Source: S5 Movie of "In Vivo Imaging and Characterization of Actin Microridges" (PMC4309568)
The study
The authors image living, anaesthetised zebrafish larvae to study actin microridges, the labyrinth-like actin ridges on the surface of superficial epithelial cells, and test what affects their structure.

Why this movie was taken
It is the wounding test. A 2.5-day-old larva transiently expresses GFP-UtrCH in epithelial cells from the krt4 promoter; the probe binds F-actin, the more stable kind, and is shown in grey. Because expression is transient, some cells may carry little or no label. One cell in the trunk (marked by a red asterisk, according to the caption) was ablated with a focused 405 nm laser (about 1 µm spot, 3-4 min) on another microscope, then the larva was moved to a spinning disk confocal. Single panel; the paper's matching figure shows maximum intensity projections. There are images from before and after wounding, so expect a gap between them. Afterwards, images are 15 s apart for about 21 min, with a printed clock. No scale bar is visible in the first or last frame.

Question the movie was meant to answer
What happens to the microridges and the cells around a wound after one epithelial cell is ablated?

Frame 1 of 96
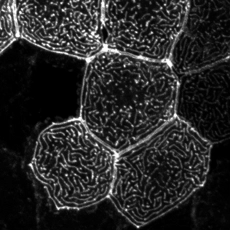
The superficial epithelial cells of the larval skin form a sealed, tightly joined sheet here, and it appears to be in its unwounded state: every labelled cell keeps closed, fairly straight borders, and none is collapsed or drawn toward a neighbour. GFP-UtrCH reports F-actin in two places. At the borders, actin lines cell contacts and brightens where several cells meet. On each apical surface, it fills the microridges, narrow membrane folds supported by actin and, in other work, thought to help hold mucus and perhaps store membrane.

Ridge pattern differs between cells. The lower-left cell carries long, winding ridges, while the central cell has shorter ones that give way to dots in its middle, probably peg-like protrusions or ridge fragments. Near borders, ridges tend to run parallel to the junction, suggesting that the cell edge helps orient them. The dark areas beside these cells are probably neighbours with little or no probe rather than holes, since expression is transient; dimmer cells at the right still show ridges.

Laser ablation will remove one cell, testing whether its neighbours reshape toward the gap and whether their microridges keep this labyrinth or reorganise as local tension and actin activity change.

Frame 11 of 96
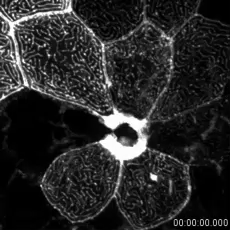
The neighbours are closing over the central cell, which was the ablation target and is now gone. The clock reads zero, but several minutes of laser exposure and transfer went unimaged, so the speed of this closure can't be read.

The surrounding cells have stretched into wedges that converge on a small remaining gap, ringed by intense F-actin. This resembles the contracting actomyosin ring that forms around laser-damaged cells in zebrafish embryo surface epithelium [PMC5665469], though myosin isn't labelled and crawling could contribute. The ring breaks where the unlabelled left neighbour reaches the gap, suggesting that much of its actin belongs to labelled neighbours, but it is also intense beside the dim right-hand cells, so remains of the labelled target could add signal.

Microridges persist in most neighbours, so wounding has not dissolved the labyrinth everywhere. The upper central cell is the exception: before wounding it carried bright, distinct short ridges, and it now shows mainly fine dots over diffuse F-actin. It may have reorganised its cortex or been injured by the laser itself. In the upper-left neighbour, ridges near the wound run along its tapering edge, probably following stretch. Ridges in the lower left cell look finer and dimmer; actin recruitment to the margin could contribute, but the upper left cell dims by a similar amount, so altered imaging contrast explains at least part.

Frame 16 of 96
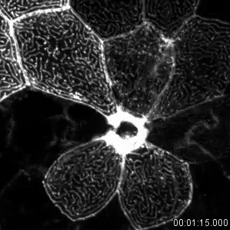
The neighbours keep drawing the wound shut, slowly: over 75 seconds the gap shrinks modestly while its F-actin ring stays intense and tightens. The ring's two arms come closer where the unlabelled left neighbour reaches in, and cell borders still converge on it. This fits purse-string contraction, though without a myosin marker crawling remains possible. Granular signal inside the gap could be remnants of the dead cell or actin at the advancing margin.

Actin also changes away from the wound. The upper central neighbour builds a bright, star-shaped focus at its far corner, with diffuse F-actin spreading beside its right border. Pull transmitted through the stretched cell may be reinforcing that junction or triggering local cortical contraction. In the lower right cell, a compact actin patch disperses within about 45 seconds, suggesting fast turnover.

Ridges in the two lower cells now look clearer and more continuous, so their earlier faintness was probably temporary or partly focus, which weakens the idea that the ring was depleting their actin.

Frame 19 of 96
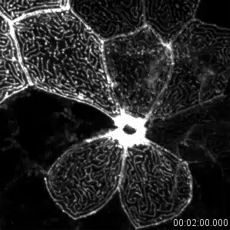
The neighbours are now closing the wound faster: in 45 seconds the gap falls to roughly a third of its area, after shrinking only modestly over the previous 75. The outer edge of the F-actin ring also draws in, so the margin is tightening rather than merely filling the hole, as a purse-string would. Its two arms have joined across the unlabelled left neighbour's side, perhaps squeezing that cell's tip off the margin. The far corners of several neighbours shift slightly toward the wound, suggesting that pull crosses whole cells.

The lower left cell gathers F-actin along its border with the left neighbour, with a ragged fringe beyond it that could be protrusion or overlap.

Farther out, the star-shaped focus condenses into a compact junctional spot. Curved, branching F-actin strands in the dim right neighbour's territory change shape between frames; one overlaps the lower right cell's outer edge, and by 2:00 another lies in the upper right neighbour and reaches its border, where ridges locally fade. Because these strands run across surface-cell borders, they probably lie deeper, perhaps as ruffles of basal cells, which migrate after wounding while the surface layer contracts [PMC7721437]. The upper central cell stays dotted, but ridges persist elsewhere, some pointing toward the wound in the lower cells.

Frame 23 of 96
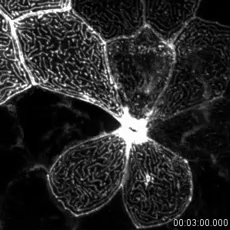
The neighbours have nearly sealed the wound: within a minute the gap narrows from an oval to a slit, with most of the loss in the first 30 seconds. The F-actin mass also becomes narrower, mainly because its left margin moves inward, so contraction continues alongside filling of the centre. The signal is too bright to resolve individual cell margins, so true membrane sealing can't be judged.

The border between the two lower cells thickens with F-actin next to the wound, probably reinforcing a junction under tension. The lower left cell's ragged fringe thins, so it was probably a transient protrusion or overlap.

Ridges near the wound in both lower cells now converge on it more clearly, suggesting that pull orients them. The upper central cell, which had already lost its distinct ridges when imaging resumed, keeps its dots and gains a bright diffuse F-actin streak beside its right border that then weakens; its far border has bent inward, perhaps through local cortical contraction. A new F-actin cluster forms in the lower right cell within about 30 seconds, while ridges around it persist.

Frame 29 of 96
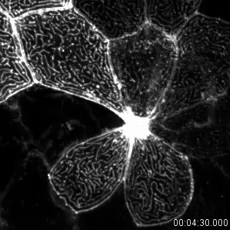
The neighbours close the last visible opening, but more slowly than before: the slit thins gradually for about 75 seconds and is gone by 4:30. The F-actin mass hardly shrinks meanwhile, so this final step looks more like opposing margins meeting, or actin filling the centre, than further large contraction. Saturated signal still hides whether new junctions have formed. The neighbours remain stretched into wedges, with ridges in both lower cells still pointing at the closure site, so closing the hole hasn't yet released the pull.

The lower right cell's F-actin cluster disperses within about 45 seconds, briefly leaving ridges that radiate from its site before a winding pattern returns. A contractile pulse could gather ridges this way without destroying them, though local assembly is also possible. The upper right neighbour shows a bright spot at 3:45-4:00, but it sits on an F-actin strand that runs across the border with the right neighbour, so it more likely belongs to moving actin beneath the surface sheet than to that cell's own cortex. Ridges around it look blurred or broken. The upper central cell stays mostly dotted, so its distinct ridges have not recovered.

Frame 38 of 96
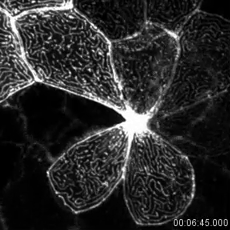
The neighbours now hold the closed site under tension while their cortex keeps remodelling. They remain wedge-shaped and converge on an intense F-actin mass that loses about a sixth of its area, so the wound machinery hasn't disassembled 2 minutes after the gap vanished and seems to keep drawing in slowly, though saturation hides any actin turnover inside.

In both lower cells, ridges nearest the wound line up more clearly toward it, those of the lower left cell partly as rows of short fragments, while ridges farther away keep winding. This graded pattern supports local pull as the orienting cue. The lower right cell also gathers a brief ridge cluster beside the shared border at 5:45-6:00. The lower left cell's border with the left neighbour gains F-actin by 5:00, bulges near the wound, then thins to a ragged fringe by 6:00, another transient protrusion or overlap.

The upper right neighbour regains clearer ridges once the bright spot has gone, while faint F-actin strands still cross its lower border, so its surface pattern was probably blurred rather than dismantled. The upper central cell stays mostly dotted; its far corner re-brightens, and an F-actin strand appears just inside its far border, perhaps a tension-bearing cable or cell overlap.

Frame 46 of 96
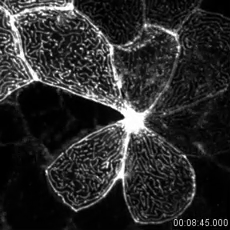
The neighbours are still under tension, and the pull now seems to be reshaping cells well beyond the closed site. The F-actin mass keeps contracting, losing nearly a fifth of its area in two minutes, so it is now about a third smaller than when the gap vanished. Meanwhile the two lower cells thicken the far end of their shared border into a bright wedge, mostly between 7:00 and 7:45, and it persists. They are probably reinforcing a corner that carries load, since diffuse F-actin also gathers alongside it in the lower right cell.

In that cell, the winding loops farther from the wound give way to shorter, straighter ridges running obliquely, so reorganisation has spread past the wound-facing end. Ridges probably break and rejoin as the cortex is strained. The lower left cell gathers a small knot of bright ridges near the shared border by 8:30, perhaps a local contractile pulse.

The upper central cell's far border bows inward toward its inner strand, leaving a deep notch. Local contraction could do this, as could the adjoining cell pushing or sliding over it. Its distinct ridges still haven't returned.

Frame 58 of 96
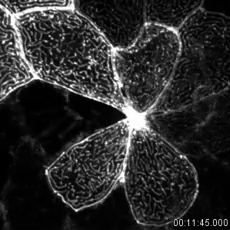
The neighbours keep tightening the site while their surfaces remodel in patches: the F-actin mass loses about another fifth of its area over three minutes. It sends a blunt finger into the lower right cell at 9:15 and withdraws it by about 10:45; its edges then look more granular. This may be the margin starting to disassemble as it contracts, though saturation hides its core.

The upper central cell's brighter diffuse patch fades and its dots and short ridge pieces stand out, but those pieces do not get longer and its overall F-actin level hardly changes, so there is no clear rebuilding yet. A spray of F-actin fans from its notched corner by 11:15, so that junction probably still carries load.

The upper left neighbour draws ridges into a star-shaped cluster at 9:15 that becomes smaller but is still recognisable at 11:45, so this gathering outlasts the brief foci seen elsewhere. The lower left cell's knot disperses, while its ridges persist, supporting a brief pulse. Ridges in both lower cells still point toward the wound. Around 10:00-10:45, branching F-actin strands run through the dim right neighbour and across its borders, again probably from a deeper layer.

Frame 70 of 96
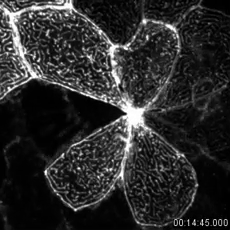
The neighbours hold their wedge shapes while the F-actin at the closed site goes on condensing. The mass loses roughly another fifth of its area in three minutes and is now less than half as large as when the gap vanished, so contraction, loss of actin or both continue long after the hole has closed.

Remodelling is also strong at borders. The two lower cells lose the bright wedge at the far end of their shared border after about 13:45, while F-actin builds closer to the wound by 14:15 and sends a short branch into the lower left cell. Load may have shifted along this junction. The upper central cell's border with the upper left neighbour thickens unevenly, with a diffuse F-actin fringe on the upper central side, probably local reinforcement.

The upper central cell's inner strand breaks into pieces, so it was not a lasting cable. Dots and short ridges persist there without a labyrinth. The lower left cell's ridges become more fragmented, whereas the lower right cell keeps longer wound-directed ones, so recovery is not uniform.

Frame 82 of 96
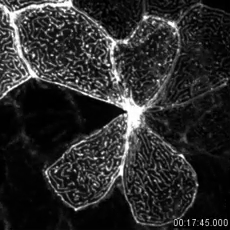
The neighbours stop condensing the closed site, and their surface ridges change unevenly. The F-actin mass, after shrinking since closure, enlarges by about a quarter between 15:15 and 17:45 and changes shape, extending late along the lower cells' shared border and sending short spikes between the two upper cells. This could be actin spreading into the junctions that meet there, or the margin loosening. The lower cells' side branch is gone by 16:15, and the upper central cell's diffuse border fringe fades, so both were temporary reinforcement.

The lower left cell recovers modestly: some fragments join into longer, winding pieces by 17:15-17:45, so the earlier breakup was partly reversible. Short pieces probably fuse end to end. The lower right cell keeps long ridges aimed at the wound, suggesting that its pull or stretch persists, whereas ridges in the upper left neighbour have largely lost the alignment they had around closure.

The upper central cell's far side shifts slightly away from the wound, perhaps relaxing. Short ridges gather beside its far border, but its middle remains mostly dots. In the upper right neighbour, F-actin strands run along the border it shares with this cell, consistent with stretch, and a small F-actin ring sits beside its lower border at 15:45-16:45, possibly another deeper structure.

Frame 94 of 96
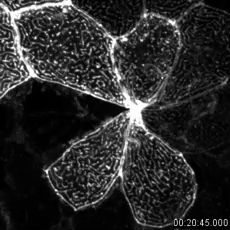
The neighbours keep the wound closed while the F-actin at its centre redistributes along the borders that meet there. The mass changes from a blunt block into a star, with a thicker arm between the two upper cells and another along the lower right cell's outer border. Meanwhile, the lower cells' shared border thins near the wound, mostly after 19:15, so its earlier extension was temporary. This probably reflects a changing load among junctions, or the ring being remodelled into ordinary contacts, although saturation hides its core.

The upper central cell's far notch flattens into a smoother curve, supporting relaxation there. Its labyrinth still hasn't returned: the short ridges beside that border give way to scattered dots, and a faint F-actin arc forms nearer the wound by 19:45.

The lower left cell's ridges become finer and shorter again, so its recovery wasn't steady. The lower right cell keeps wound-directed ridges, suggesting lasting stretch. A small actin hook near its wound-facing tip shows that local assembly continues.

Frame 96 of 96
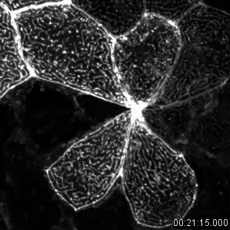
The neighbours still hold the wound closed, and their smaller actin structures turn over within seconds while the overall arrangement stays put. In 30 seconds the lower right cell's hook breaks into faint pieces, and the upper central cell's arc fades, so both were brief local assemblies. The F-actin arm along the lower right cell's outer border thins and turns granular. This weakens the earlier reading of a steady redistribution into junctions; the arms probably grow and shrink as load or actin assembly fluctuates. A small diffuse patch appears in that cell's middle, perhaps another short pulse, while its ridges still point toward the wound.

Over the movie, the neighbours close the hole within minutes but remain wedge-shaped around dense F-actin at 21 minutes. Microridges survive this, realigning, fragmenting and partly rejoining, probably with changing cortical tension alongside their ordinary turnover. Alignment lasts in the lower right cell but has largely faded in the lower left and upper left cells. The upper central cell, which lost its distinct ridges before imaging resumed, has not regained them, so its recovery must take longer than was imaged, if it occurs.

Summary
Superficial epithelial cells form a sealed sheet, with F-actin lining their contacts and supporting surface microridges. Before wounding, the labelled cells have closed borders and distinct ridges, and the target's middle is dotted (frame 1). After an unimaged gap, the target is gone at 0:00, its neighbours converge on a small hole ringed by dense F-actin, and the upper central cell has lost its distinct ridges to dots and diffuse actin. The ring tightens and the hole shrinks by roughly 30% until 1:15, faster until about 2:30, and is no longer visible by 4:30. A contractile purse-string probably drives this, though crawling may contribute. The cells stay wedge-shaped while the actin mass keeps shrinking, to less than half its size at closure by 14:45; it then enlarges somewhat and becomes star-shaped. Ridges near the wound align toward it, most strongly around closure or soon after. By 21:15 this alignment remains in the lower right cell but has largely faded in the lower left and upper left cells, and the upper central cell has not recovered.

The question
The neighbours stretch into the vacated space and close it beneath an intense F-actin ring, while microridges persist in most of them but reorganise. Ridges align toward the wound, break into shorter pieces or dots, and rejoin in places. The movie answers the question partly. Frames 1 and 11 show the change across the gap, 11–29 show closure, and 38, 70 and 96 show lasting stretch and ridge remodelling. The earliest response is missing, saturation hides whether junctions sealed, and force is not measured. In the same study's movie of microridge dynamics with no reported wound (S3), ridges also break and rejoin within minutes and run along the converging borders of a cell corner. Breakage and rejoining alone are therefore not evidence of a wound response, and part of the alignment may follow from the tapered cell shape.

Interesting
1. Ridges gather into bright foci in several neighbours: the lower right cell's cluster fades within about a minute, while the upper left cell's star remains recognisable for over two minutes (frames 22–58). They could be contractile pulses triggered by calcium or tension. The foci are clear, but their cause is a guess. Imaging calcium, myosin and actin together, in wounded and unwounded skin, would test this.

2. The upper central cell goes from distinct ridges to dots and diffuse actin before imaging resumes and stays that way, while the lower right cell keeps long aligned ridges (frames 1, 11 and 96). Strain or contraction may differ between cells, or the laser may have injured one. The matching of this cell across the gap rests on its corners and neighbours and looks secure; the cause is uncertain. Myosin inhibition, strain mapping and sham laser exposure nearby could separate these.

3. Curved F-actin strands on the wound's right side change shape within 15 seconds and run across the borders of surface cells (frames 16–29 and 51–54). They probably lie beneath the sheet, perhaps in basal cells, which in other larval skin wounds migrate while the superficial layer contracts as a purse-string [PMC7721437]. I am fairly sure they cross borders, but not which cells they belong to. Separate labels for the two layers, with optical sections instead of projections, would test it.

